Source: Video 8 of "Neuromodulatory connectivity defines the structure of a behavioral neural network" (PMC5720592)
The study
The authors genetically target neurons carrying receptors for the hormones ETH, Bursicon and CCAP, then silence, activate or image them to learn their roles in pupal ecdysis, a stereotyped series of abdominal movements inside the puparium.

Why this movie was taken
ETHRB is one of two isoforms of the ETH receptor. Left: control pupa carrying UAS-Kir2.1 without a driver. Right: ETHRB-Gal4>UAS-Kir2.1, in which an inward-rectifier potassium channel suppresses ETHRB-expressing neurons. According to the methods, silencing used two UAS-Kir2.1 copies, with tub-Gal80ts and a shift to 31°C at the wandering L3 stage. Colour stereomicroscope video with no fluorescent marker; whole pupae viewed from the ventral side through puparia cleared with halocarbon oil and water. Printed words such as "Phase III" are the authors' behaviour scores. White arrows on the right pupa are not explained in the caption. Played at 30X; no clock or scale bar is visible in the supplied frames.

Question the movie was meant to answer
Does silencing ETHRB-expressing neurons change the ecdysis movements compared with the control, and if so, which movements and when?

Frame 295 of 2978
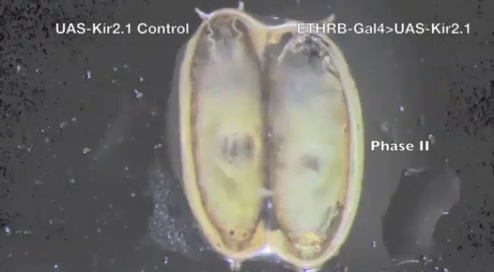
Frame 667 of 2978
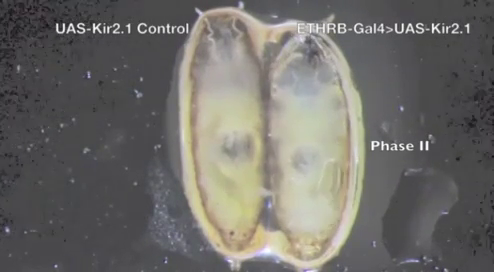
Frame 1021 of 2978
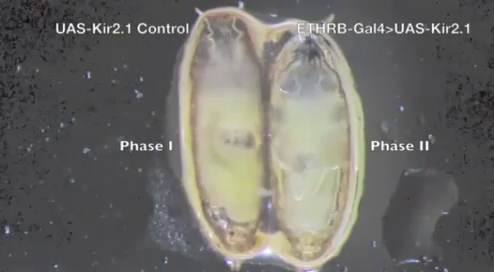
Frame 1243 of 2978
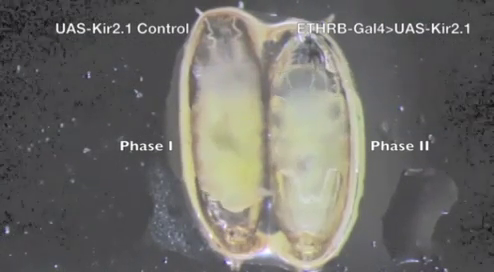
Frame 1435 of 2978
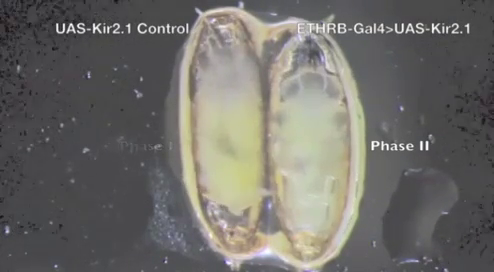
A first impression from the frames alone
The everted head stays clear for much longer in the silenced pupa before opaque tissue fills it. Seen: the control's head appears as a clear dome at about 1500, is still chambered at 1616-1701, and is largely opaque by 1951, roughly 300-450 frames later. The silenced pupa's head appears at about 281-286, stays clear and chambered through 1616, and turns pale only between about 1700 and 2041, at least 1,400 frames later. Known: fat-body tissue is pushed forward into the head by internal pressure around ecdysis. Inference: silencing may spare the fast fluid-driven eversion but slow the transfer of tissue that needs sustained abdominal pressure. In that case the weaker motor output has a consequence separate from the missing lift. The phase scores do not capture this.

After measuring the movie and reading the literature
Head-clearing delay not tied to silenced neurons
In this movie the one silenced fly pupa keeps its new head see-through about three times longer than its neighbour, but one of four unsilenced pupae in the paper's movies is just as slow, so a single animal gives no good reason to blame the silenced neurons.

The tests that would settle this claim could not be run: there is one silenced pupa, no Gal4-only control, and no labelled fat body. What follows is a comparison of that one animal with four unsilenced pupae.

When a fly pupa sheds its larval cuticle, the head is pushed out from inside the thorax. At first it looks like clear, partitioned chambers, and later it turns pale. The first reader saw the pupa with silenced ETHRB neurons keep its head clear longer than its neighbour and proposed that weaker abdominal pumping slowed the entry of fat tissue.

The difference between the two animals is there. In the silenced pupa the eversion jerk is at frames 281-286, and the chambers turn pale over about 1640-2041. In the control, eversion is at about 1476-1506 and paling runs from about 1871, with one chamber still visible at 2011, later than the reader thought. A colour index reaches its midpoint about 20 min after eversion in the silenced pupa and about 6-7 min in the control, assuming 30 frames per second.

The genotype explanation is not supported. The reader named equally long delays in controls as the refuting result, and 1 of 4 unsilenced pupae shows it: the video 9 control, midpoint about 26 min, chambers filled only by about 3421-3781 after eversion at about 1500. Against my reading, the other three fill sooner (about 6-7, 8 and 12 min), although video 1 still had a clear lateral head about 16 min after eversion and video 3 still showed chambers at 13 min, near the end of its record. The slow control also lacks tub-Gal80ts and comes from a slower series. A modest real delay is therefore not excluded.

The cause is untested. About 48 motion peaks preceded filling in the silenced pupa against about 20 in the control, while its Phase II motion was lower, 3.2 against 4.2 (rough). The abdomen was active, but pressure was not measured and weak strokes remain possible. Filling does not follow the scored phases consistently.

The source paper reports the missing lift and retained bubble and plots a longer mean Phase II after silencing (Figure 7C). The passages read do not mention head clarity. The nearest paper opened, PMC8331185, reports disrupted muscle activity in swings of ETHRB-silenced pupae, not head filling. My judgement: individual variation seen through one pair, about 60%; a delay that follows slower overall tempo, about 22%.

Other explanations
1. Real slowing as part of a slower overall tempo (about 22%). For: Phase II and clear interval are both about 2.5-3 times longer than in the neighbour; Figure 7C also shows a longer mean Phase II after silencing (about 20 against 15 min). Against: filling is not locked to phase: it falls at the end of Phase II in the main control, about 150-500 frames after it in the silenced pupa, after it in video 1, and over 1,000 frames before it in the video 9 control.
2. The reader's idea, weak abdominal output selectively slows tissue transfer (about 8%). For: lift is absent; mean motion in Phase II was lower in the silenced pupa (3.2 against 4.2); later work finds disrupted M1 activity in swings of ETHRB-silenced pupae. Against: about 48 motion peaks preceded filling against about 20 in the control, at the same median interval (25 frames), and motion stayed higher for longer (rough counts from every fifth frame). More cycles with later filling would also fit weak strokes, so this does not exclude the idea.
3. The retained gas bubble or adhering old cuticle changes clarity or displaces tissue (about 8%, overlaps with 1). For: the bubble stays in the body and the head front separates slowly. Against: pupae that expelled the bubble are also clear for over 13 min in videos 1, 3 and 9.
4. Optical or display artefact (about 2%). Paling is seen directly against a stable thorax reference, though shed cuticle adds to it after frame 1681.

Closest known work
Nearest: PMC8331185 (Elliott et al. 2021; opened, passages and the ETHRB section): ETHRB silencing with muscle calcium imaging (N=6). Reports attenuated P1 activity, missing lift components and disrupted M1 activity during later swings, and illustrates swings raising anterior pressure. Same: motor output is altered after ETHRB silencing. Differs: nothing on head opacity or tissue entering the head in what I read.
PMC5720592 (source; opened, passages): same experiment and phase durations; no head-filling measure found.
PMC8464599 and PMC10451713 (opened only by the keyword 'head'): fat-body dissociation; nothing returned on tissue entering the head.
PMC4581697 and PMC7736071: abstract openings only; ETH-receptor neurons schedule ecdysis phases.
Six searches gave no measurement of head filling after eversion. That larval fat cells are pushed into the head is background knowledge, not tested here. Left as new: only an untested timing difference in one pair.

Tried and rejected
Green/thorax brightness in fixed head regions: confounded by contractions, glare, cuticle and head-front retreat; only one region per pupa gave a usable step in several cases. A check stopped on a memory error at video 1 and was redone in a check. Automatic reading of phase labels found nothing, so label times come from the supplied frames. Video 9's other pupa (non-CCAP/ETHRA>Kir) has a midpoint about 25 min, but it is silenced in another set of neurons and is not counted as a control. Literature checks found no usable paper on fat tissue entering the head.

